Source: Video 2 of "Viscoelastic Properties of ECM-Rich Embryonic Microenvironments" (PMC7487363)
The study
The authors inject ferromagnetic nickel nanorods (3 µm long, 300 nm wide), which form aggregates, into quail embryos at HH stage 4. They culture the embryos on agarose between two crossed pairs of electromagnets and use the aggregates as probes of the mechanical properties of living tissue.

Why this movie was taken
It is the fluorescence companion to a transmitted-light movie and shows one aggregate from that movie by epifluorescence. Green is a mixture of directly labelled antibodies against the extracellular matrix proteins fibrillin (JB3) and fibronectin (B3D6), injected into the extracellular space. The nanorods are not labelled; the paper says aggregates appear as dark areas against the matrix fluorescence. The external magnetic field is switched in direction during recording; the related kymograph gives 1 s intervals. Single panel, no printed clock or scale bar. The general imaging settings are 15.44 frames/s and 0.4 µm/pixel, but whether they apply to this file is unsure. The stage is also unsure (HH7 in the companion movie's caption, HH10 in the text).

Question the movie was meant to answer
What, if anything, happens to the labelled extracellular matrix around the aggregate when the magnetic field direction is switched?

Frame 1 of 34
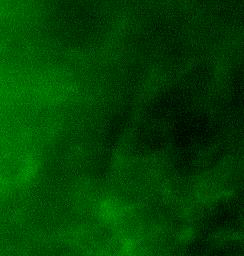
The quail embryo at this age is a set of thin cell sheets with extracellular matrix between them. Fibronectin and fibrillin assemble into fibres in these spaces. In early avian embryos generally, cells grip fibronectin through integrins, so cells and matrix form one mechanically linked material that can store force elastically and, over longer times, flow and remodel. A nickel aggregate lodged in this material feels a torque when the field changes direction. How far it turns, and whether it springs back, depends on the resistance of its surroundings. If matrix fibres are attached to it, they should be dragged along; if it sits among cells or in a fluid pocket, they may barely move.

Here the JB3/B3D6 signal shows an uneven matrix: a broad, diffuse antibody-rich area, several compact patches that are probably fibre clumps or folds, and matrix-poor areas between them. Epifluorescence blends layers above and below focus, so single fibres are not resolved. Near the centre, a narrow dark streak lies beside a faint oblique band of matrix, with a larger dark area on the band's other side. Either dark region could be the unlabelled aggregate, but cell bodies or poorly labelled tissue would look similar. One frame cannot show strain or the field's direction; motion locked to the switching would identify the probe.

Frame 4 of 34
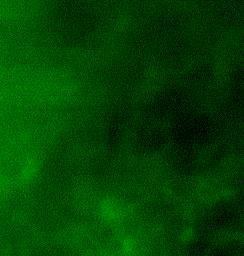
The aggregate has probably begun to answer a change in field direction. Through frame 3 the narrow dark streak keeps a steady lean of about 15° from upright. By frame 4 it is shorter and steeper, with its lower end blurred, as if caught partway through a turn. Cell crawling or matrix remodelling would hardly do this in one frame interval, whereas magnetic torque could. The streak is therefore the better candidate for the nickel probe. The larger dark area stays put and is more likely poorly labelled tissue.

The JB3/B3D6 band alongside the streak, and the brighter spot at its lower end, dim at the same time. They lie in the path the lower end takes as the streak steepens, so opaque metal sweeping over them explains the loss most simply; fibres pulled or tilted out of focus could add to it, and degradation is unlikely this fast. The larger matrix patches have hardly moved yet, any shift being near the noise, and fine detail softens slightly, so this frame cannot show how far deformation spreads. If distant matrix turns along with the streak, masking could not explain it and mechanical coupling would be established.

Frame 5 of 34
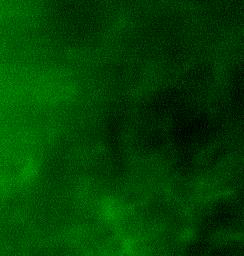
The aggregate has swung through the upright and now leans the opposite way, its lower end displaced toward the matrix-poor area. From a lean of about 15° one way in frames 1 to 3 it has reached about 12° the other way, a turn of nearly 30° within two frame intervals. Its middle barely moves while the two arms move in opposite directions, as magnetic torque would produce. Frame 4 therefore probably caught it mid-turn.

The surrounding JB3/B3D6 matrix has turned with it. The patch beyond the lower end has shifted the way that end swung, and matrix around the aggregate tends to move in the same rotational sense. Near the tips the shift is roughly a degree and a half about the aggregate's centre, and farther out it is smaller. Such movement lies beyond the region the metal sweeps, so masking cannot explain it: the aggregate is mechanically linked to the matrix and drags it. Masking still probably explains the dark path over the band beside the lower end. The matrix turns far less than the probe, as expected if strain is concentrated close to it, although blending of focal layers may also dilute the movement.

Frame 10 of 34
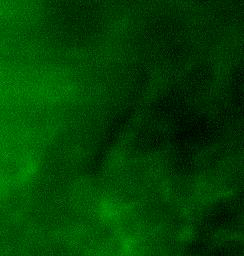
The aggregate swings back and goes well past its starting orientation. From frame 5 to 8 it holds its lean with at most a slight further drift, is nearly upright and blurred in frame 9, and by frame 10 leans about 27° the original way, compared with about 15° in frames 1 to 3. A hold followed by a fast turn fits a second field switch. Recoil alone should not carry it beyond where it began, so this swing is probably driven. The starting orientation lies between the two driven ones and was perhaps the aggregate's resting position before any torque acted.

The JB3/B3D6 matrix reverses too. Patches around the aggregate turn back together with it and also pass their starting positions, with the largest shifts near the aggregate and smaller ones farther away. Reversal with the probe makes mechanical coupling convincing and argues against fibre breakage or the probe spinning freely in a fluid pocket. The band and bright spot by the lower end reappear as that end leaves them and covers ground on the far side, so masking is also at work there.

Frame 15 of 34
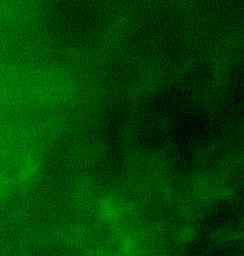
The aggregate has turned outward again, repeating the swing of frames 4 and 5. After frame 10 it settles a few degrees further, to about 30°, and holds through frame 13; frame 14 keeps this lean but is softer. By frame 15 its lower end has swung about 40°, to a lean of about 10° toward the matrix-poor area. A small late movement after a fast turn is typical of a viscoelastic surround. In mouse embryonic tissue, a magnetic bead likewise jumps and then creeps (PMC7327709).

The JB3/B3D6 matrix turns outward with it. Around the aggregate, patches move in the same rotational sense as the probe, by roughly two degrees near its tips and less farther away, so strain reaches at least about one aggregate length from its centre. The bright spot beside the lower end dims as that end covers it, which is masking. Patches the metal never crosses move as well, so the matrix is being dragged. The pauses suggest magnetic torque balanced by elastic resistance, although the field itself is not shown.

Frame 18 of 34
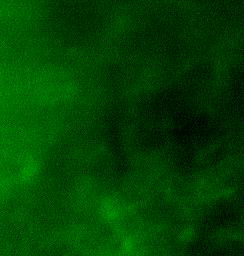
The aggregate has all but completed its second outward turn and is now creeping the last few degrees. Its lower end was already most of the way over in frame 15, and from frame 15 to 18 it edges on toward the matrix-poor area in ever smaller steps while the streak sharpens. The lean, about 12°, matches frames 5 to 8. A fast turn followed by a slow approach to a plateau is what a viscoelastic solid would allow. Reaching the same position on two cycles suggests that the first swing did not grossly break or permanently displace the surrounding tissue.

The JB3/B3D6 matrix holds its turned position along with the probe. The patch beyond the lower end sits further along in the direction that end swung than it did before the turn, and patches around the aggregate are displaced in the same rotational sense, less so with distance. This is close to their displacement in frames 5 to 8, so the matrix stores the strain for as long as the probe holds it and does not visibly slip back.

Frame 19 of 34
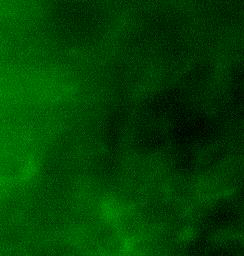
The aggregate is starting its second return swing. After holding its lean through frame 18, its lower end has moved back away from the matrix-poor area, while its faint upper part has shifted the other way, leaving it nearly upright and smeared. Ends moving in opposite directions indicate rotation about the middle, as a magnetic torque would produce, rather than drift with the tissue. Abrupt turns near frames 4, 9, 15 and now 19 fit a field switched about every five frames, so this reversal is probably driven; elastic recoil of strained matrix would push the same way at first.

The JB3/B3D6 matrix is unloading in step. Patches around the aggregate turn back with it and are now close to midway between their two extremes, within the same frame interval. So prompt a reversal means the matrix follows the probe without a visible lag at this frame spacing. The signal also brightens where the lower end has left, as expected where metal had been masking matrix.

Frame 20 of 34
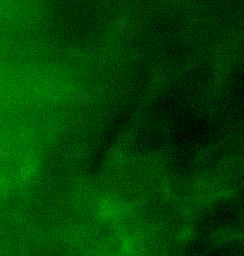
The aggregate has nearly completed its second return swing, again passing well beyond where it stood in frames 1 to 3 and reaching the stronger lean of frames 10 to 14. It was nearly upright and smeared in frame 19, but is now a sharp, long, oblique streak leaning about 27°, with its lower end farther from the matrix-poor area. Most of this reversal took about two frame intervals, which fits a magnetically driven turn. The surrounding tissue lets the probe retrace its path after two cycles, so there is no sign of accumulating damage or drift.

The JB3/B3D6 matrix has turned back with it and overshot its starting position in the same way as the probe. Displacement is again largest next to the aggregate and falls with distance, the pattern of an elastic sheet or gel twisted from its centre. The band along the aggregate and the bright spot beside its lower end return because that end has uncovered them, but the coordinated movement of more distant patches confirms that matrix is being carried as well.

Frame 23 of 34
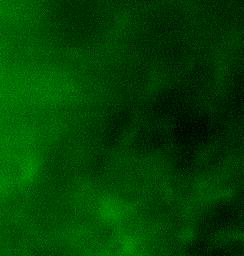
The aggregate first finishes settling, then begins a third outward swing. Between frames 20 and 21 the streak straightens and its lower end moves slightly further, to the lean of about 30° it also reached after frame 10. That small final movement after a fast turn points to a viscoelastic surround, which yields quickly and then a little more. The aggregate then holds through frame 22, and by frame 23 only a short, blurred core remains, its lower end nearly gone, as expected if the probe is sweeping during the exposure.

The JB3/B3D6 matrix around the aggregate starts to unwind in the same frame, leaving its strained position in frame 22 for one roughly midway between the extremes. Fine detail softens across the field, so a brief focus change may blur this frame, but a focus change alone would not turn matrix about the aggregate. The bright spot beside the lower end dims as metal sweeps toward it, again masking, while part of the adjacent band persists.

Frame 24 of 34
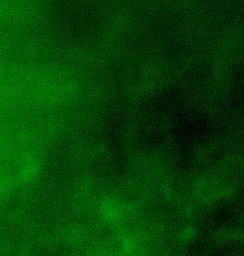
The aggregate has swung outward for a third time. The short, blurred core of frame 23 is now a long, narrow streak, with its lower end tilted toward the matrix-poor area and a fainter upper part leaning the opposite way. This is rotation about the middle through about 40°, into nearly the same orientation as in frames 5 to 8 and 16 to 18, so frame 23 was probably a mid-turn snapshot. The surrounding tissue yields to the torque in the same way, with no obvious stiffening or loosening over three cycles.

The JB3/B3D6 matrix has again been dragged outward. Nearby patches turn by a few degrees about the aggregate's centre and more distant ones by less, to about the same positions as on the two earlier outward swings. Three repeats of the same amplitude mean that the matrix is still attached and has not visibly torn or slipped. The rest of the band beside the aggregate has faded where the lower end now lies and the spot on the vacated side has reappeared, partly because metal masks one and uncovers the other.

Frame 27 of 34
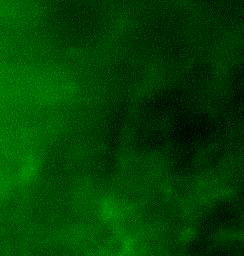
The aggregate leaves its outward orientation for a third time. It holds through frame 26 with at most a slight further creep. By frame 27 its lower end has moved away from the matrix-poor area and its upper part leans toward it, giving a lean of about 8°, again by turning about its middle. That is only a little over halfway back to where it stood in frames 1 to 3, and far short of the 30° of the two driven return swings. Unlike the smeared streaks of frames 9 and 19, it is fairly distinct here, so it may be moving slowly. A new field switch and elastic recoil after the torque is removed would both start this way, and this frame alone cannot tell them apart. Recent turns are about four frames apart, somewhat closer than the five I estimated.

The JB3/B3D6 matrix recoils with it. Patches around the aggregate have turned most of the way back toward the positions they held at the start of the movie. The band and the spot beside the lower end partly re-emerge as the metal leaves them, still dimmer than at the start.

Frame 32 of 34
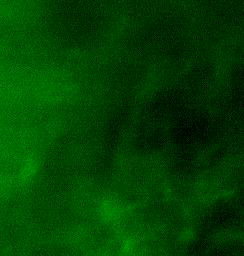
The aggregate does not complete a third return swing. It stays between the two driven orientations and creeps slowly toward the one it had at the start. From frame 27 to 32 its lower end keeps edging away from the matrix-poor area, in shrinking steps, and by frame 32 has recovered about four fifths of the way to its position in frames 1 to 3. It never approaches the 30° lean of frames 10 to 14 and 20 to 22. The simplest reading is that the field has been removed: strained tissue springs the probe back within a frame or so, then relaxes more slowly as viscous elements yield. Mouse embryonic tissue likewise recovers gradually after a magnetic force is removed (PMC7327709). A weaker field in another direction could also park the probe here, and the field is not shown.

The JB3/B3D6 matrix has returned near its undeformed position, without a further abrupt shift. The spot beside the lower end brightens gradually as the metal creeps off it, so its earlier changes were not bleaching or remodelling.

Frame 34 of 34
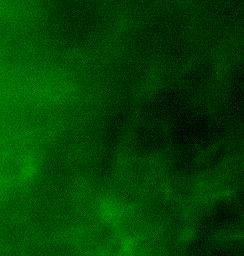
The aggregate is almost at rest at the end of the movie, close to but not quite at its starting orientation. Its slow creep has faded: the lower end has covered about 85% of the distance back to its place in frames 1 to 3, leaving a lean of about 9° where it began near 15°. Stopping short suggests that most of the deformation was elastic while a small part was viscous or plastic, or simply that recovery was not finished when recording stopped. With no new swing since frame 27, the field was probably off, though the recording does not show it.

The JB3/B3D6 matrix also ends near its starting position. Over three outward and two full return swings it turned with the aggregate each time, most strongly nearby and more weakly to about one aggregate length away, then recovered when the probe did. Masking by the metal accounts for some of the dimming right beside it, but not for this wider movement. The aggregate therefore appears anchored in a mostly elastic cell–matrix material that stays connected through repeated twisting, with no visible tearing.

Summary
In the early quail embryo, cells and fibronectin- and fibrillin-rich matrix generally form a linked material that resists deformation. The nickel aggregate, an unlabelled dark streak in the JB3/B3D6 signal, takes three orientations. It starts at a lean of about 15° (frames 1–3). It then swings outward to about 12° the other way (around frames 4–5, 15 and 24) and back past its start to about 30° (frames 10 and 20), turning about its middle through some 40° within a frame or two and then creeping a few degrees. The last return, from frame 27, is different: the aggregate stops between the driven orientations and creeps slowly toward its start, about 85% recovered by the end. The transmitted-light companion movie of this aggregate shows the same sequence and the same slow final recovery. The field is not shown, and the time per frame is uncertain (about half a minute in total if 1 s applies).

The surrounding matrix turns with the aggregate on every swing and comes back with it. The tissue therefore behaves as a mostly elastic solid with a slower, viscous part, and shows no visible tearing or accumulating drift.

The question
When the field direction is presumably switched, the labelled matrix rotates around the aggregate in the same sense as the aggregate, like a small vortex. Patches around it move together, and the movement follows the aggregate's angle through the movie. Between the two driven orientations, matrix near the tips shifts by about 2–3% of the aggregate's length (roughly 3° about its centre), and matrix about one aggregate length from the centre by under 1%. Much of this lies outside the area the metal sweeps, so masking cannot explain it. Right beside the metal, where the band and bright spot fade and return, masking and true movement are mixed.

The displacement reverses with each swing and the matrix ends near its starting position. Rupture is not visible. Blended focal layers mean that strain in the aggregate's own plane may be larger than measured, and single fibres are not resolved.

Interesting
First, the matrix turns only a few degrees for a 40° turn of the aggregate, and its displacement falls with distance. Strain may be concentrated in a soft or loosely attached layer next to the metal, or the aggregate and the labelled matrix may lie at different depths. Confidence in the decay is high, in either cause low. Confocal tracking of matrix around the aggregate would separate them.

Second, the aggregate ends near its starting orientation, which neither driven state shares. The field was probably off at both ends of the movie and the tissue pulled the probe back: quickly at first, then slowly. Confidence is moderate, because the field is not recorded. Mouse embryonic tissue also responds at once, creeps, and recovers gradually after a magnetic force ends (PMC7327709). Recording the coil current and a longer recovery would show whether the missing part is slow elasticity or permanent flow.

Third, if the crossed magnets turn the field by 90°, a swing of only about 40° means that tissue resistance holds the aggregate back from full alignment. Confidence is low to moderate, because the field angles and the aggregate's magnetic axis are unknown. Varying field strength would test it: a probe held by elastic tissue should turn further in a stronger field, one that is free should not.

